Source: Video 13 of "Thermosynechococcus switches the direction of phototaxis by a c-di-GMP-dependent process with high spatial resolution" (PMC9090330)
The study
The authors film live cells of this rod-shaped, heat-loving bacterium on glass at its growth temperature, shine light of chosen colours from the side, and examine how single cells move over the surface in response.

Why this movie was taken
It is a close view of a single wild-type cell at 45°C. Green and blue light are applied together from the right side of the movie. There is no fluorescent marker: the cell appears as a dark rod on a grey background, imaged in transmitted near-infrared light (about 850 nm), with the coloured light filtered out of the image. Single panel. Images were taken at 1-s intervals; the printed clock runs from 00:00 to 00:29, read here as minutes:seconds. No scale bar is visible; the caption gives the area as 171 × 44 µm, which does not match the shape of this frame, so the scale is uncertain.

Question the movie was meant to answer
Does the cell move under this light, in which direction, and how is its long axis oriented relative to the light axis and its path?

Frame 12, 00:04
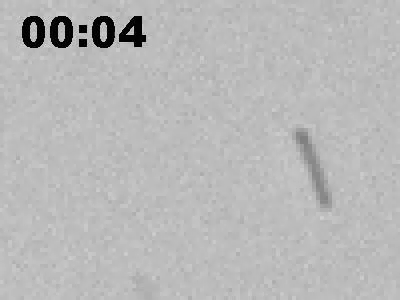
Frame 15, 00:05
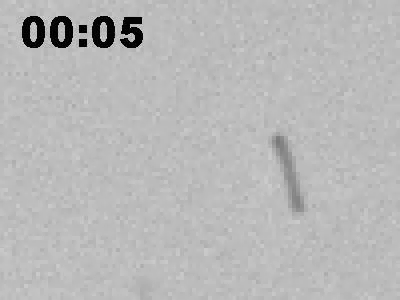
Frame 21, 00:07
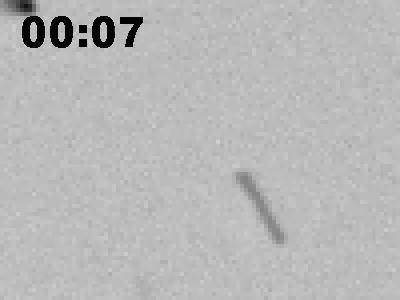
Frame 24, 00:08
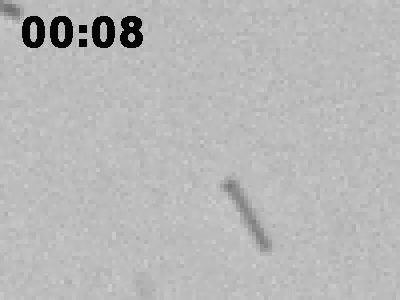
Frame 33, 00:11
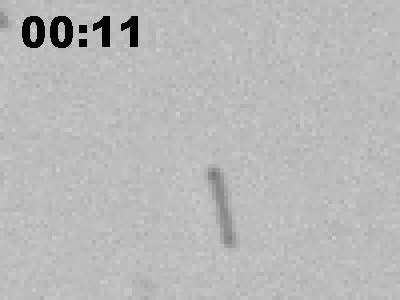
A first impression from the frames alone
After 00:02 wrong-way excursions occur almost only at one pole, while the other behaves like a ratchet. By eye tracking of both ends, after 00:02 the darker pole swings toward the light at about five seconds (00:10, 00:15, 00:16, 00:21, 00:29). The other pole moves away or holds, with only small returns at 00:22 and 00:29. Total path lengths of the two poles are similar, so the difference lies in slipping and not in activity. Distance from the light does not easily explain it: the ratchet-like pole did not slip back while it was the source-facing pole (00:03-00:11), and the slipping pole also slipped while it was the far one (00:10). This suggests lasting functional polarity, for example more pili or firmer adhesion at one pole (inference). It could also explain why the firm pole ends up leading and the rod settles obliquely. Other work describes pili at both poles, but the notes do not consider that the poles may be unequal for tens of seconds.

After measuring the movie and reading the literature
One cell end backs up more than other
As this one rod-shaped bacterium creeps away from light, one end steps back towards the light 6 times and the other once, but the largest part of the imbalance is a single two-second swing, and one cell watched for half a minute cannot show that the two ends are built differently.

The tests that would settle this could not be run: there is one cell, and no other opened movie keeps pole identity for long enough.

The cell is a rod about 10 µm long that creeps away from green and blue light, holding the glass at both ends. The first reader saw one end repeatedly step back towards the light while the other advanced like a ratchet. I refitted both ends in each of the 30 real images. The description is accurate for the chosen window: after 00:02 the darker end makes 5 of 27 backward steps above 5 pixels, the other none. Fitting error is about half a pixel.

The conclusion is weaker. The window begins just after the supposedly firm end makes its own step back of 16.6 pixels, the second largest of the movie. Over the whole track the counts are 6 v 1 of 29. Swapping the ends' labels at random gives p = 0.13-0.24 for the whole track and 0.06-0.24 for the window, depending on block length (whole-track single-step swaps). A simulation of identical ends is less kind to chance: 4.6%, 2.1% and 0.5% of runs for three versions of the pattern, none corrected for choosing the pattern by eye. So chance is preferred, not proved.

The five events are also not alike. Two are one continuous swing at 00:15-00:16, with the rod pivoting about a nearly still far end; one, at 00:21, coincides with a recovery of projected length; one, at 00:29, moves both ends back. Without the swing a three-fold difference remains. Pole and position are confounded: the dark end was light-facing in 19 of 29 steps. The other end made no large step back in its ten light-facing steps, which counts for the reader.

The simplest account is ordinary twitching, with ends pulling and releasing. Pili as the cause are not visible here. The excursions run at 1.4-3.1 µm/s, near published retraction speeds, so 'slip' is itself an inference. In two pilus-labelled movies one end is brighter for seconds, but the brighter end backs up less in one and more in the other.

The source paper plots both end tracks of this very cell in Figure 6A, including the zigzag of one end and the first backward step of the other, without discussing the difference; its model concerns asymmetry within each pole. In Thermus, horizontal cells have denser pili at the leading end, so unequal ends are plausible elsewhere. For this cell they remain untested.

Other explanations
A. Lasting functional polarity (more pili or firmer adhesion at B), about 17%. For: the 0.5-4.6% simulation results; T back-steps in both roles (once leading, at 00:10); B has none >5 px for the last 27 s, including while light-facing. Against: B's large back-step at 00:02; label-swap tests not significant; no pili visible in this movie. In the pilus movies PilA signal is unequal between poles (video 18 top/bottom 1.98 in 100% of frames; video 20 1.41, top brighter in 93%), which fits unequal poles, but the brighter pole backs up less in video 20 (3.6 v 10.1 px) and more in video 18 (6.8 v 1.1 px): 1 cell of 2 each way. Signal may include neighbour glow and uneven illumination.
B. The trailing, light-facing end backs up whichever it is, about 10%. For: of 7 steps >5 px, 5 are by a trailing pole and 2 by a leading pole. Against: the summed distance is less one-sided (52.2 v 31.5 px), all 5 belong to T, and trailing B made 0 of 10. Role and pole are confounded: T trailed in 19 of 29 steps. No separate significance test was run.
C. Out-of-plane tilt as the main cause, about 5%. For: length falls to 65 px at 00:19-00:20 (about 22° if tilt) and recovers at 00:21. Against: length is 70-71 px through 00:15-00:16.
D. Stage drift or other, about 3%. Drift was not measured; the faint spot at the bottom stays put by eye, and a rigid shift cannot make T move 19 px while B stays still.
Excluded: fitting noise, repeated frames, swapped poles.

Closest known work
Nearest: PMC9090330 (source, opened): same cell, both pole tracks plotted. What is left as new is only the count of back-steps per pole and the untested idea of lasting inequality.
PMC4263163 (opened, passages): Pseudomonas aeruginosa crawling; leading and trailing poles tracked separately, pulling actions and fast slingshots. Same jerky two-pole motion; no light, no lasting pole inequality in what I read.
PMC11125545 (opened, passages): model and tracking of P. aeruginosa, crawling versus walking; unbalanced pilus force lifts the trailing pole. Assumes pili around the leading pole.
PMC12393216 (opened, passages): Thermus thermophilus; horizontal cells have pili at both poles but denser at the leading one, similar retraction speeds at both. Closest case of unequal poles; driven by water flow, not light.
PMC7519303 and PMC10519157 (abstracts only): pole-to-pole pilus polarity in Myxococcus and Pseudomonas.
No report of pole-specific backslip in Thermosynechococcus appeared in 7 searches; that is not proof of absence.

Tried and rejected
Pole darkness as a sign of a lifted end: T is darker in 27 of 30 s with no obvious link to back-steps; not formally tested. Video 14: the rod stands up repeatedly and axis direction jumps, so poles cannot be followed; its fitted midpoint backs up >5 px in 16 of 59 steps, so wrong-way motion occurs in that cell too, though standing and tilting contribute. Video 12 free cell: near-90° axis jumps, identity lost. Video 4: cells too small and too far apart in time. Videos 18/20: too short, and the two disagree. Video 16 (beads, same light) was not opened because all five openings were used.

